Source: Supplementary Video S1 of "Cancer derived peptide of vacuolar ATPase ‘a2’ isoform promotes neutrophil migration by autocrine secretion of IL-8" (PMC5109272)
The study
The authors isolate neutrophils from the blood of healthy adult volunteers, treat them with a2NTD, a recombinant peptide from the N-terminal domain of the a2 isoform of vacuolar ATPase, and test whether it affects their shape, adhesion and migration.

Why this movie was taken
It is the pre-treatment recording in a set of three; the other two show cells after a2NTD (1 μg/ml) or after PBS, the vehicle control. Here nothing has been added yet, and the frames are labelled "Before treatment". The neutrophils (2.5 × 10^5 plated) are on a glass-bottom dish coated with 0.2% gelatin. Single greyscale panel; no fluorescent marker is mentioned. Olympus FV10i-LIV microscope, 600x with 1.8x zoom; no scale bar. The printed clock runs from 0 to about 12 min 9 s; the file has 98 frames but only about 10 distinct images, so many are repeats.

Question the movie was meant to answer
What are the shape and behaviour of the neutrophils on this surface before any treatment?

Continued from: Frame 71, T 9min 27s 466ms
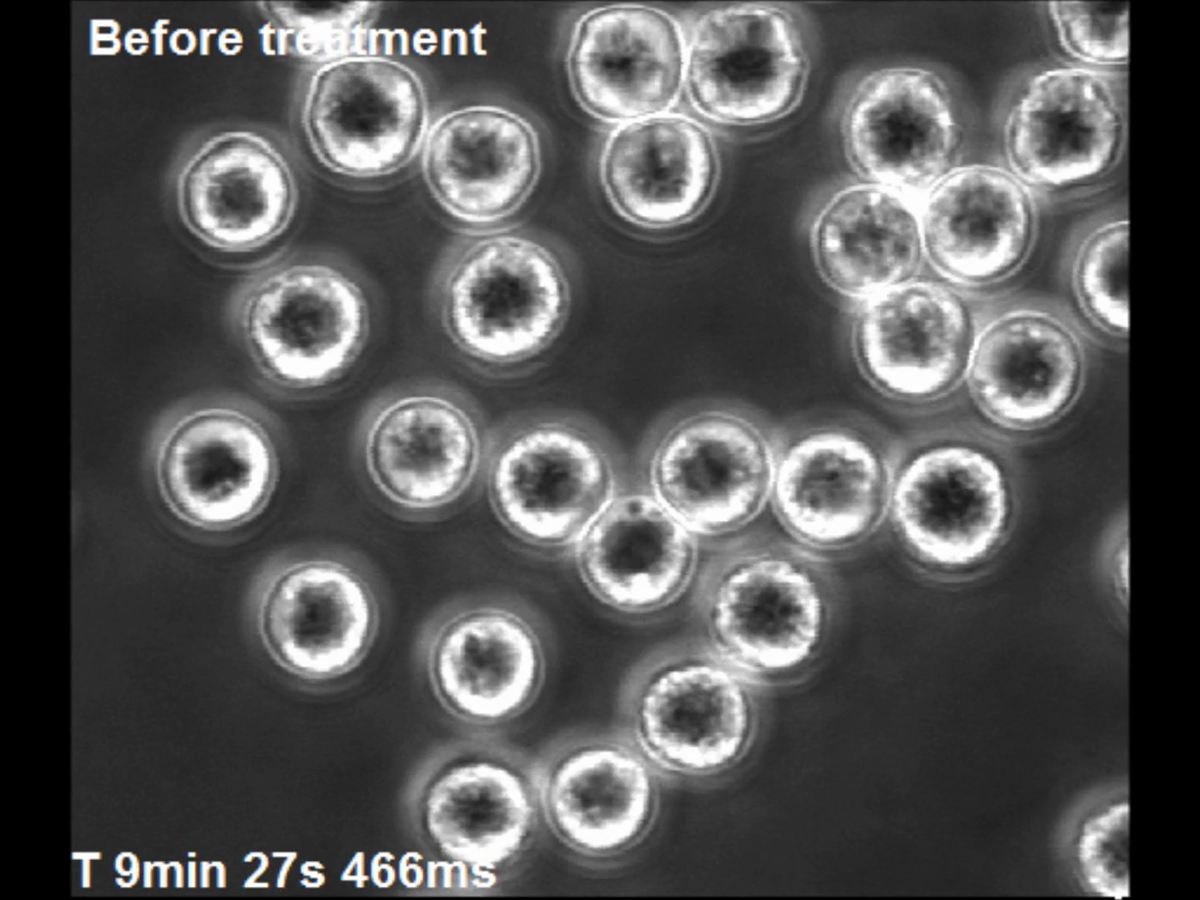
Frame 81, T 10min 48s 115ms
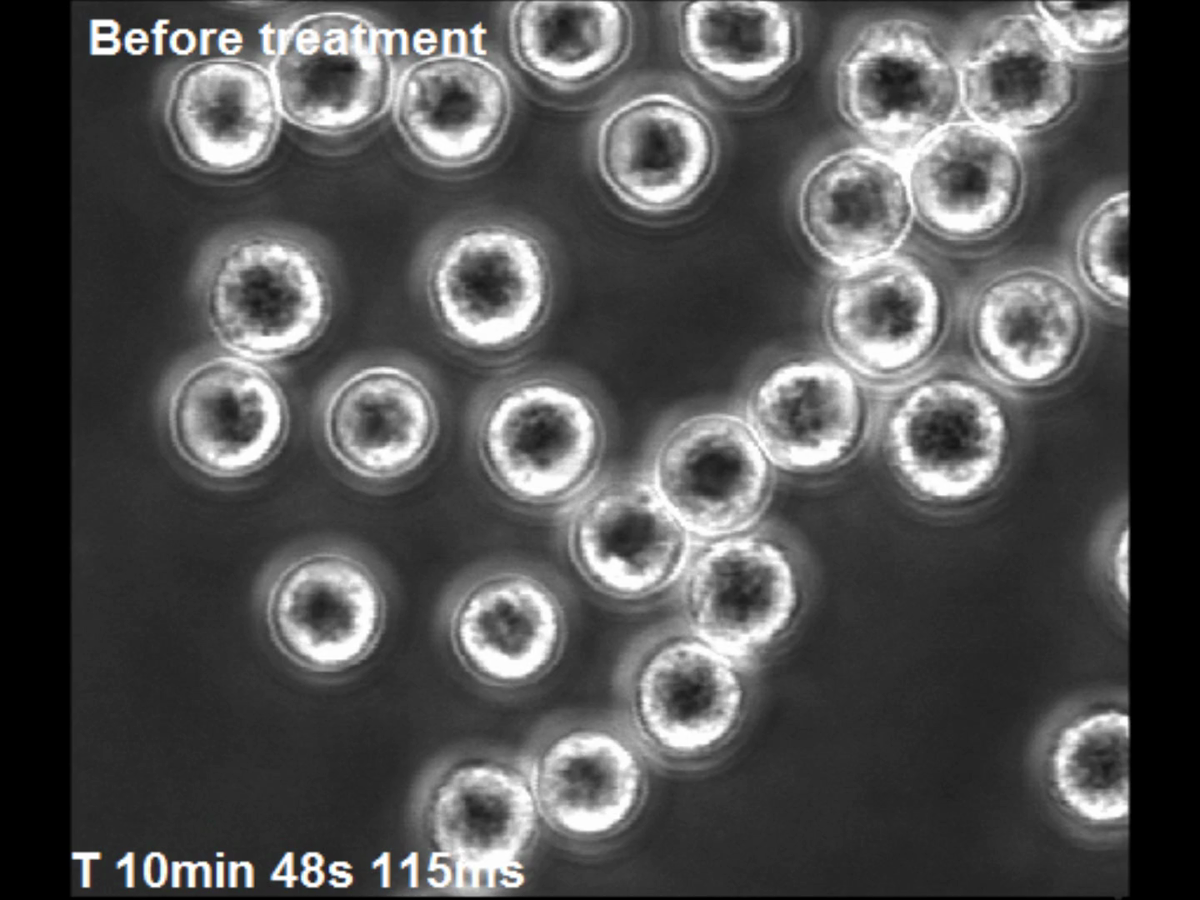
The neutrophils still behave as resting, weakly held cells: mostly upward drift rearranges their contacts without polarizing any of them. The largest shifts are about 0.7 of a cell diameter, with no lamellipodium or tail, which still favours passive transport.

The central anchored cell holds its place, and the neighbour that drifted against it from below has now stopped there too. Its right-hand neighbour has pivoted around to its upper side while staying in touch, and has parted from the cell on its own right. A second cell drifting up from below now also meets the anchored one, so it is probably acting as an obstacle that collects passing cells into a longer, loose chain.

The three cells packed together at the top have come apart, showing that close packing did not produce firm adhesion. At the upper left, the original trio has lined up again: its leftmost cell, left behind while anchored, has drifted up to meet the other two. Contacts can therefore re-form as easily as they break. One left-hand cell now has an off-centre dark interior but a round outline, which fits rotation or organelle movement better than polarization.

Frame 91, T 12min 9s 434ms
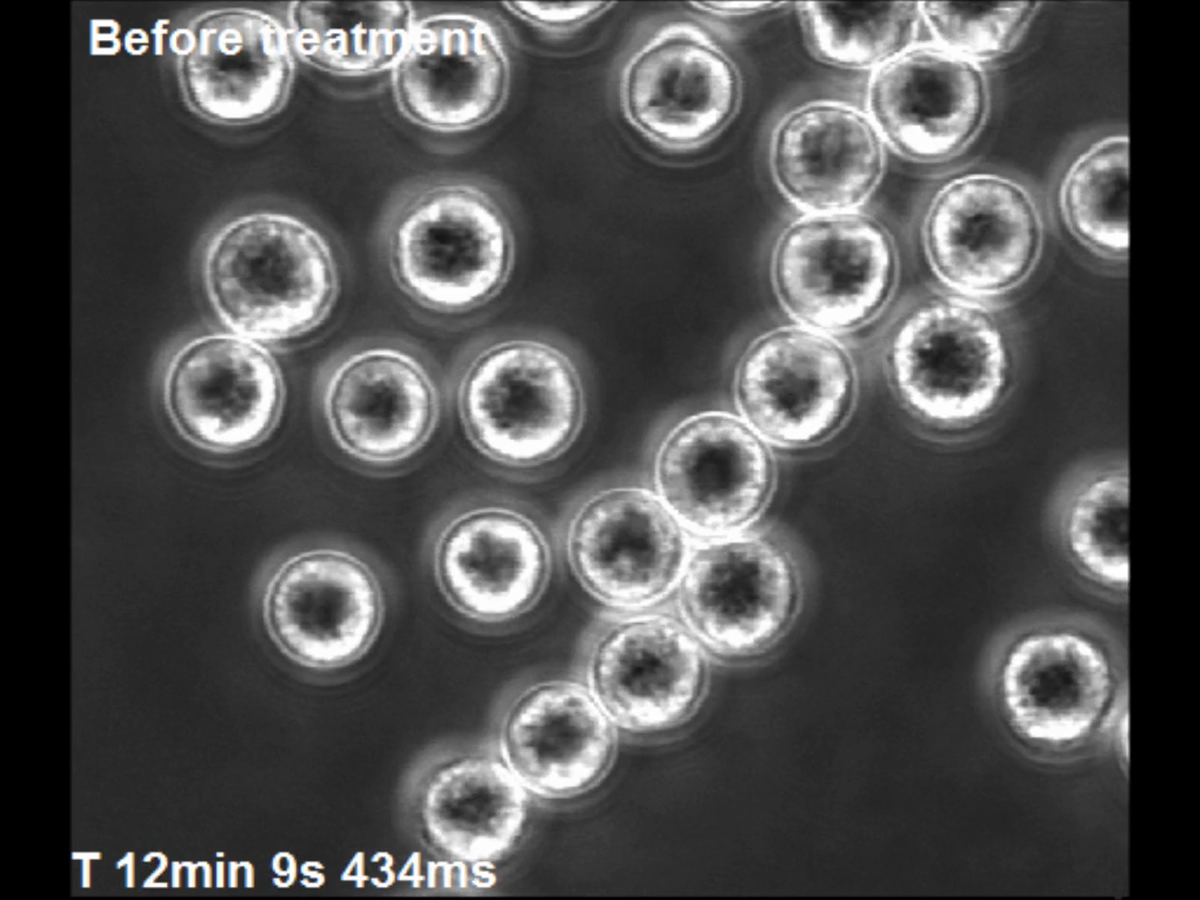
The neutrophils end this baseline as they began, mostly round and weakly held, with drift reshuffling them rather than any cell visibly polarizing. The central anchored cell and the two touching it from below now all hold nearly still, while other cells drift up and left, by up to about 0.9 of a diameter. These movements close gaps to form a long, winding chain through the middle, ending at the bottom cell, which itself barely moves. The stationary cells probably just collect passing ones, since a left-hand neighbour has simultaneously pulled away from the group. One isolated cell at the lower left also barely moves, so some grip the gelatin without needing neighbours.

The formerly oval cell at the upper left now looks about a tenth broader and paler while staying circular; slight early flattening is possible, but so is a change in its height relative to focus. One top cell moves up and right, against the leftward trend, and shows a small pointed cap on its upper margin. A bleb or brief protrusion could do this, but other cells along that edge also have displaced halo arcs and angular outlines, so distorted imaging is more likely. Over about 12 minutes, sustained spreading or clear crawling never appeared, though the drift could hide slow migration.

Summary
Resting neutrophils stay almost spherical because their wrinkled membrane is tethered to cortical actin (PMC6471475), and weakly adhesive because their β2 integrins are mostly inactive (PMC8417109). Activating signals normally break this symmetry, producing an actin-driven front, a contractile rear and stronger adhesion. None of that machinery is labelled here, so its state is inferred from shape. From 0 to 12 min 9 s nearly all cells stayed round, without a sustained lamellipodium or tail. Most moved mainly upward and to the left, typically by about 0.4 and at most about 0.9 of a diameter per 80 s, probably carried by weak flow. Grip on the gelatin varied: one central cell and one near the bottom kept their places throughout, while the trio's leftmost cell held until 6 min 44 s and had released by 8 min 6 s. Contacts formed and broke repeatedly: the trio broke up by 6 min 44 s and had lined up again by 10 min 48 s, and by 12 min 9 s passing cells had collected into a winding chain. Slight scalloping or squaring, present in one cell from the start and clearest from 2 min 42 s to 5 min 23 s, never became polarization.

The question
Before treatment, the neutrophils are round, unspread and unpolarized, and most are loosely held on gelatin. The movie answers the shape question clearly: cells at 0, 6 min 44 s and 12 min 9 s have nearly the same circular outlines. The companion recordings support this: PBS-treated cells also stay round while drifting, whereas many a2NTD-treated cells later darken, flatten and elongate, so such changes would have been visible here. The movie answers the behaviour question only partly. Cells change position, but the mostly shared direction, the missing fronts and tails, and the fixed cells among moving ones favour passive transport over crawling. Slow migration or ruffles lasting less than the roughly 80 s between images could be missed, and adhesion strength was not measured. This movie alone says nothing about the effect of a2NTD.

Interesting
First, two cells stayed fixed for 12 minutes without visibly spreading, while neighbours moved past. A few integrin contacts or nonspecific sticking could hold them. I am confident of the difference in movement, but not of its cause. Interference reflection microscopy, controlled flow and β2-integrin blockade would test it.

Second, touching cells readily parted and met again; packing at the top by 9 min 27 s did not last, and the left-hand trio separated and regrouped. This suggests little cell-to-cell adhesion, and the final chain probably reflects trapping behind fixed cells. I am moderately sure. Longer recording with and without flow, plus blocking antibodies against L-selectin or β2 integrins, could separate trapping from adhesion.

Third, a few outlines were squared or rough, one top cell had a pointed cap, and one upper-left cell looked about a tenth broader at 12 min 9 s. Mild priming could produce blebs, abortive protrusions or early flattening. However, angular outlines and displaced halos were commoner toward one edge of the field and focus changed between images, so confidence is low. Faster imaging with an actin probe, and CD62L and CD11b staining for priming, would help.

